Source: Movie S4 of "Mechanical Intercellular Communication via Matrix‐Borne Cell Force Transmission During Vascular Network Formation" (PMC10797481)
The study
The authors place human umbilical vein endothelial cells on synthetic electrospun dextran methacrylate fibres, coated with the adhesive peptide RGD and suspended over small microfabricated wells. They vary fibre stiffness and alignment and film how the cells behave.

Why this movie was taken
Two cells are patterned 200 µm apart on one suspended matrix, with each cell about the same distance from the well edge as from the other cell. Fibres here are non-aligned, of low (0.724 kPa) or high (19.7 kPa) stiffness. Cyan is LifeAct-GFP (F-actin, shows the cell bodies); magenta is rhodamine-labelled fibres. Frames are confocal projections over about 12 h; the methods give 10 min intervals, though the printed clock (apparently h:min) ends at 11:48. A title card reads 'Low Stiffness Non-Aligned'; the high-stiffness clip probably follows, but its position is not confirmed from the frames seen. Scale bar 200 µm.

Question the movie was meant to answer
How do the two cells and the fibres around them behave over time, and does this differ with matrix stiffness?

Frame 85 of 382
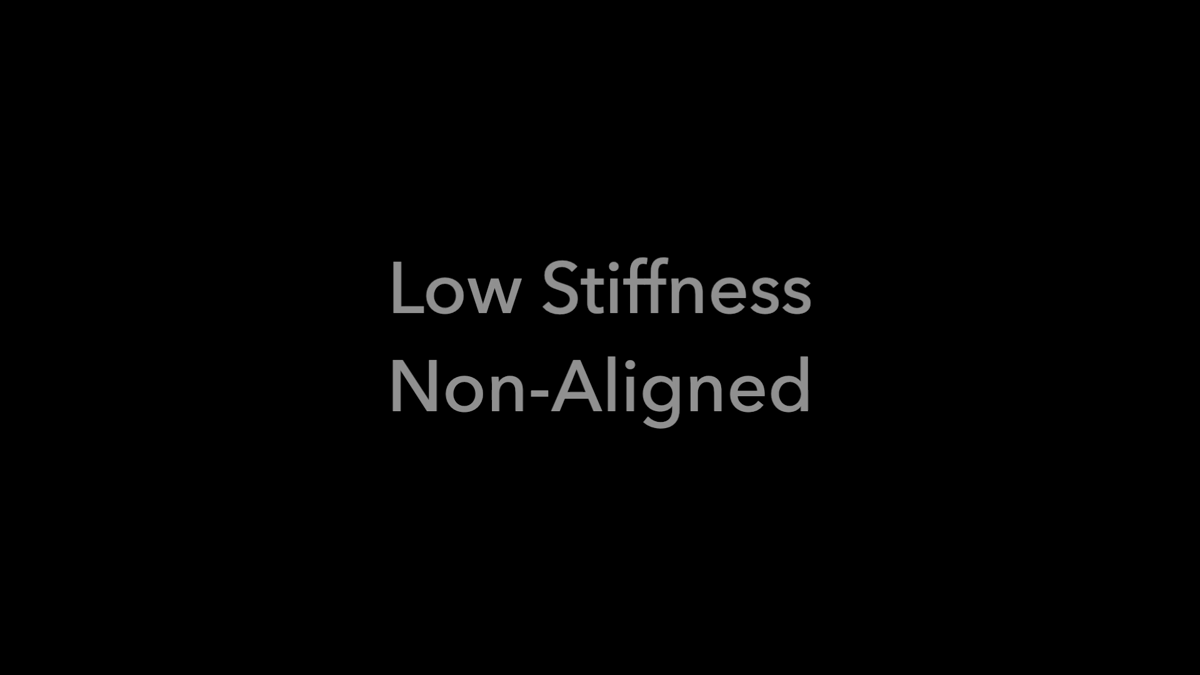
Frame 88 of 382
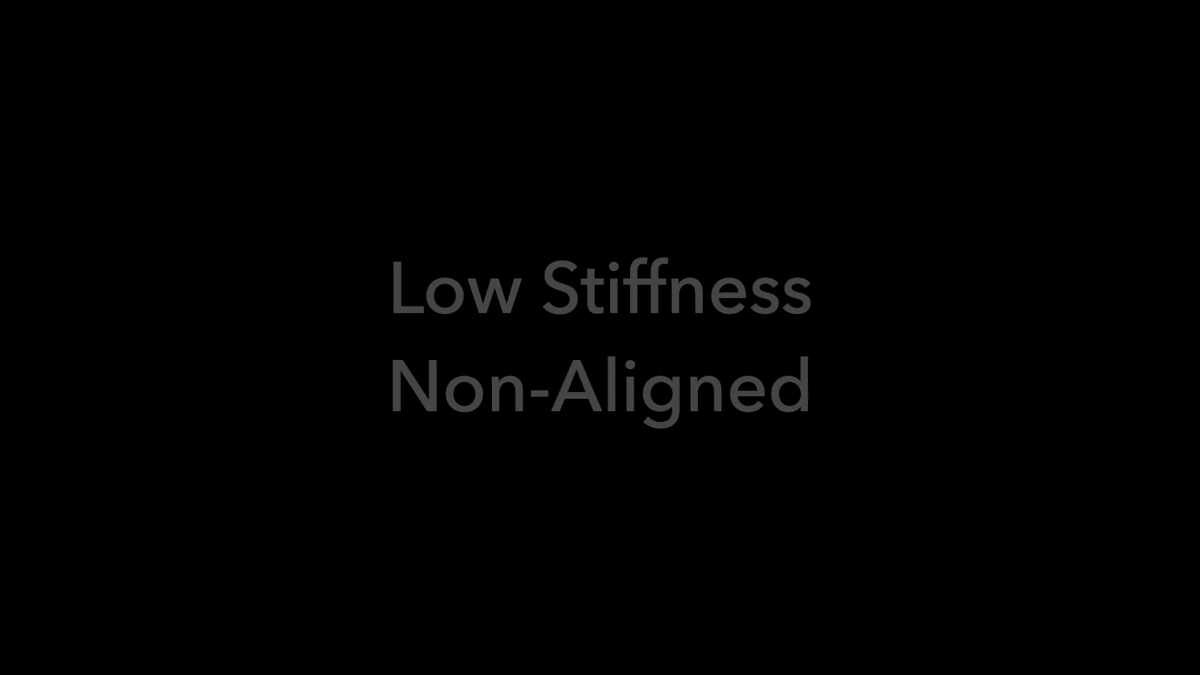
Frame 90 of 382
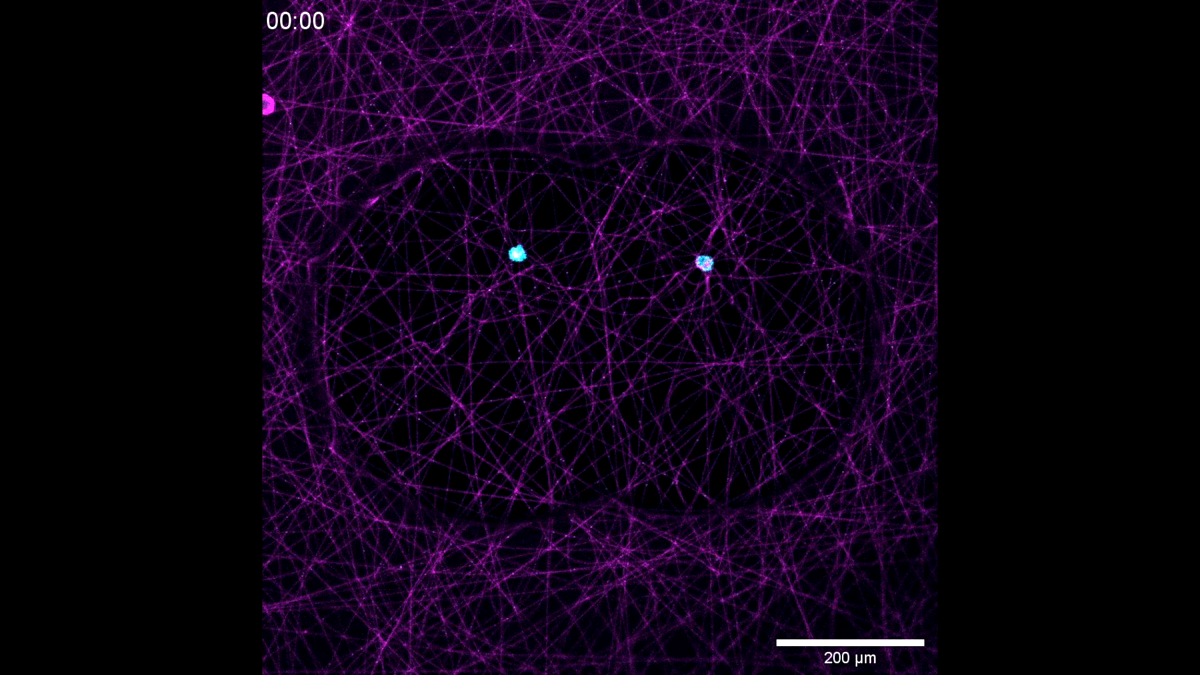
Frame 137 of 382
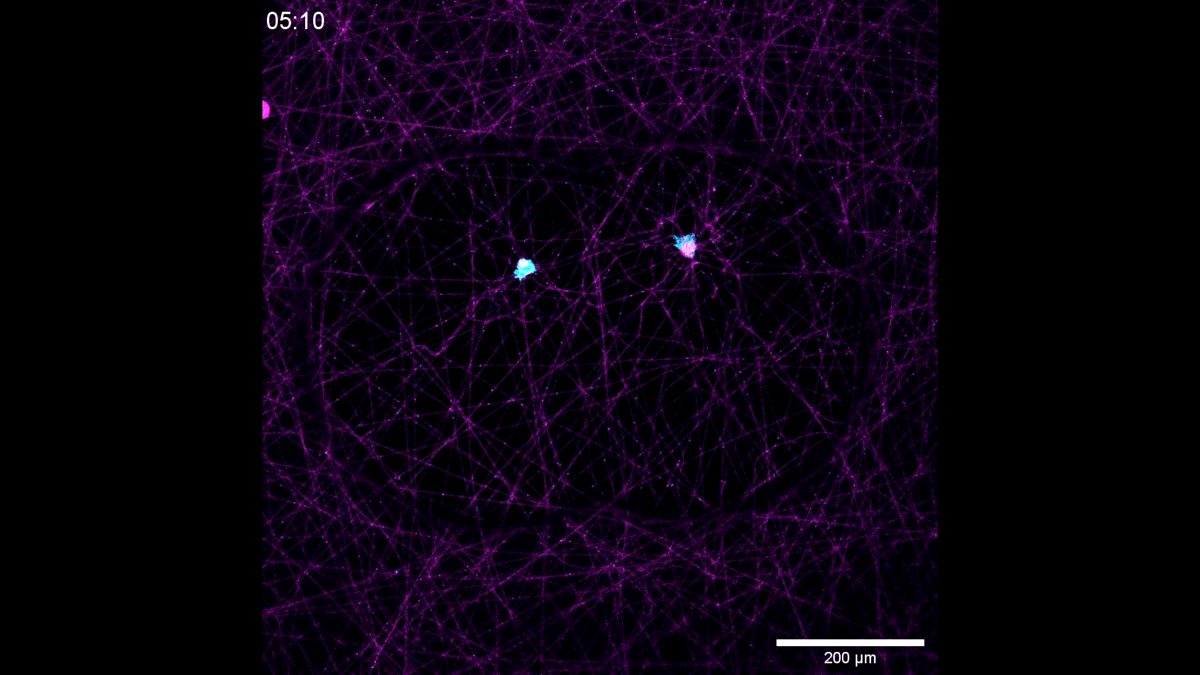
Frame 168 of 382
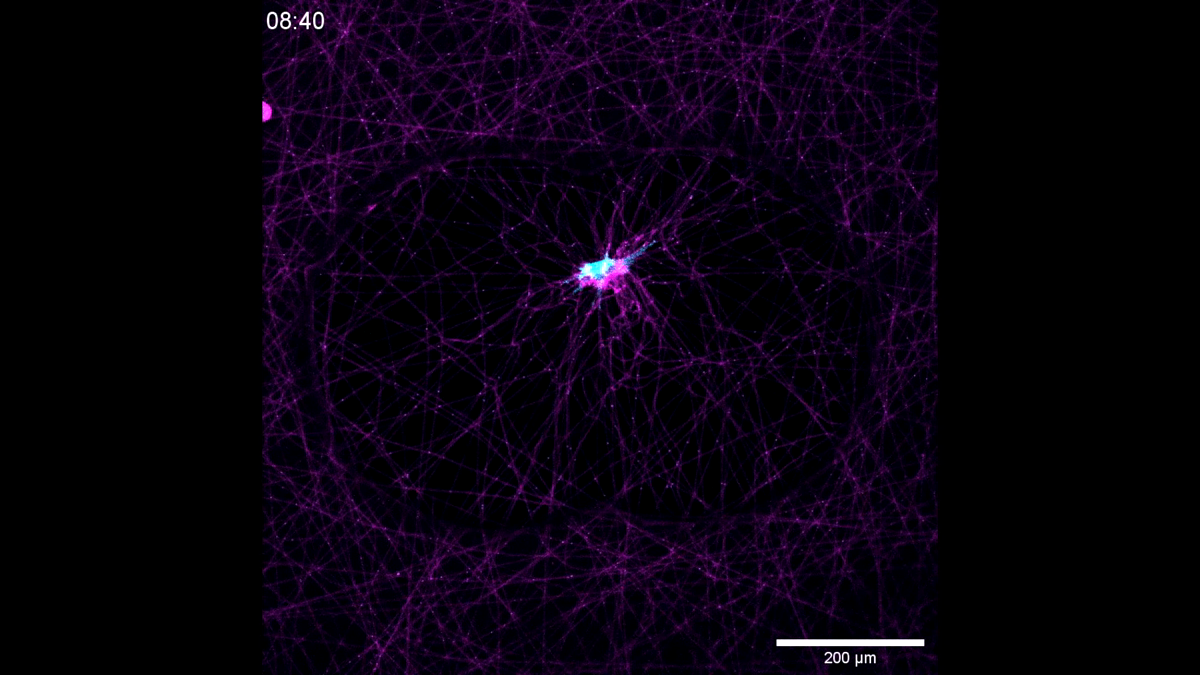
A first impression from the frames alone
The cell that pulls first loses: dominance switches from the left-hand to the right-hand cell before any contact. Seen: fibres near the left-hand cell shift toward it first (4-6 µm by 03:20) and mid-gap fibres follow (about 7 µm by 04:40). By 05:10 the mid-gap fibres reverse toward the right-hand cell, which has just formed an F-actin cap, while the left-hand cell withdraws its lobe and slips back and the fibres around it relax. All F-actin is still 85-95 µm from the mid-gap. Known: adhesions can reinforce under load or detach when overloaded. Inference: the shared mesh may act as a rope, so that a small difference in grip grows into one puller and one passenger. The first cell's pull may even have triggered the second, but the cap at 04:20 appears before the mid-gap displacement reaches its peak, so order alone does not prove this. If reproducible, the background does not explain this switch.

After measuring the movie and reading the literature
Middle fibres switch sides; cause not settled
In the one soft non-aligned cell pair filmed, the fibres midway between two vessel-lining cells drift towards one cell and then swing to the other; the second cell was already pulling harder before the first let go, and lone cells also let go of fibres, though less completely, so the film cannot tell a contest from coincidence.

What cannot be tested comes first. Whether one cell's pull makes the other let go needs many pairs, lone-cell release rates and faster frames. There is one event here.

The reversal itself is real. With repeats removed and rim drift subtracted, mid-gap fibres move 7-9 µm towards the left cell by 4:40, turn back by 5:10 and lie about 16 µm towards the right cell at 5:50; two trackers agree against scatter of about 0.2 µm per step. The left cell's fibre convergence along the gap falls from about 21 to 6 µm (26.6 to 6.1 by a second detector) while the right cell's rises to 17-19 µm. The left cell drops its right-facing lobe by 4:50 and slips back about 15 µm by 5:20.

The story of a first puller who loses needs trimming. Across the gap the right cell had drawn in 10 µm of mesh by 2:00, against 3.5 for the left, though mostly in the first hour when the field was drifting fast. Its pull climbed again from about 3:50, an hour before the left cell recoiled. The left cell did not lose all grip: its cross-axis convergence stayed near 12-15 µm through the release as it put out a lobe to the lower left.

Order does not decide cause. Fibres beside the right cell move right in the 4:50-5:00 step and the left cell's outer fibres recoil one step later, but fibres beside the left cell also moved in that earlier step, after its lobe had gone.

Lone cells cut both ways. Both measured soft lone cells release fibres with no partner, by up to 8.8 µm (Movie 2) and 19.5 µm (Movie 3, a sparser mesh). In the soft aligned pair one cell gives up nearly all its 12 µm while its partner's pull is flat, and no handover follows. So release does not need a rising opponent. Yet the left cell here gave up 20.5 µm, 77% of its pull, against 32% and 21% in the lone cells, which favours coupling. The stiff pair hardly moves its fibres.

The paper plots speed and fibre alignment for what is probably this pair (Fig. 3D,E); the figures and passages I opened do not separate the two cells' pulls. The same group has described stretch, apparent adhesion failure and recoil (PMC6414652). I favour two fluctuating pullers (about 50%), with coupling at about 30%.

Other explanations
1) Coupling or rope competition: the right cell's pull unseated the left cell's along-gap grip (about 0.3). For: its ramp precedes the left recoil; upper-band motion peaks near the right cell (+7.9 µm, 5:00-5:10); the release is more complete than in 2 of 2 lone cells. Against: lobe already gone by 4:50; fibres by the left cell move in the same step; no handover in the other soft pair; one-frame order; one event.
2) Release first, mesh springs back, right cell only seems to take over (about 0.15 as sole cause). For: lobe loss precedes the reversal; the first 7-8 µm returns fibres only to their start. Against: they overshoot to +16 µm, and the right cell's own convergence rises to 19-28 µm.
3) Drift, focus or splicing (<0.03): rim subtraction, two trackers, repeats removed, stiff clip still (<=0.2 µm release). Max projection hides motion in depth.
4) Left cell as passenger after 5:30 is a description, not a cause: fits along the gap (convergence about 6-7 µm) but not across it (15-18 µm).

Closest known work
Nearest: PMC6414652 (passages opened; same group, synthetic fibre matrices). Cells stretch deformable fibres, then apparent adhesion failure causes sudden matrix recoil. Same: build-up then abrupt release on soft fibres. Differs: mainly aligned fibres, fibroblast-type cells, no pair. PMC10797481 (source, passages opened): pairs, alignment and attraction, no per-cell timing. PMC6478854 (passages opened): macrophages move towards contracting fibroblasts or pulled needles; a distant response to pull, but one puller and one responder. PMC8077938 (abstract only): model of motile cells interacting through mutual substrate deformation. What is left as new: one description of mid-gap fibres changing sides as one cell releases and its partner ramps. Six searches gave no paper on alternating dominance, a weak negative.

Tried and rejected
Rejected: drift, focus or repeats as the cause; tracker artefact; release as the only cause; 'right cell silent until 4:20'; 'left cell loses all grip'. Withdrawn from my first draft: the claim that lone cells release equally. The like-for-like detector gave a larger, more complete release in the pair. Also against a simple early-right story: the right cell's cross-axis convergence dips from 9.9 to 7.0 µm at 2:00-2:10, and most of it arose before 1:00. Not separable: left-cell lobe loss at 4:40-4:50 and right-cell pull, at 10-min frames.

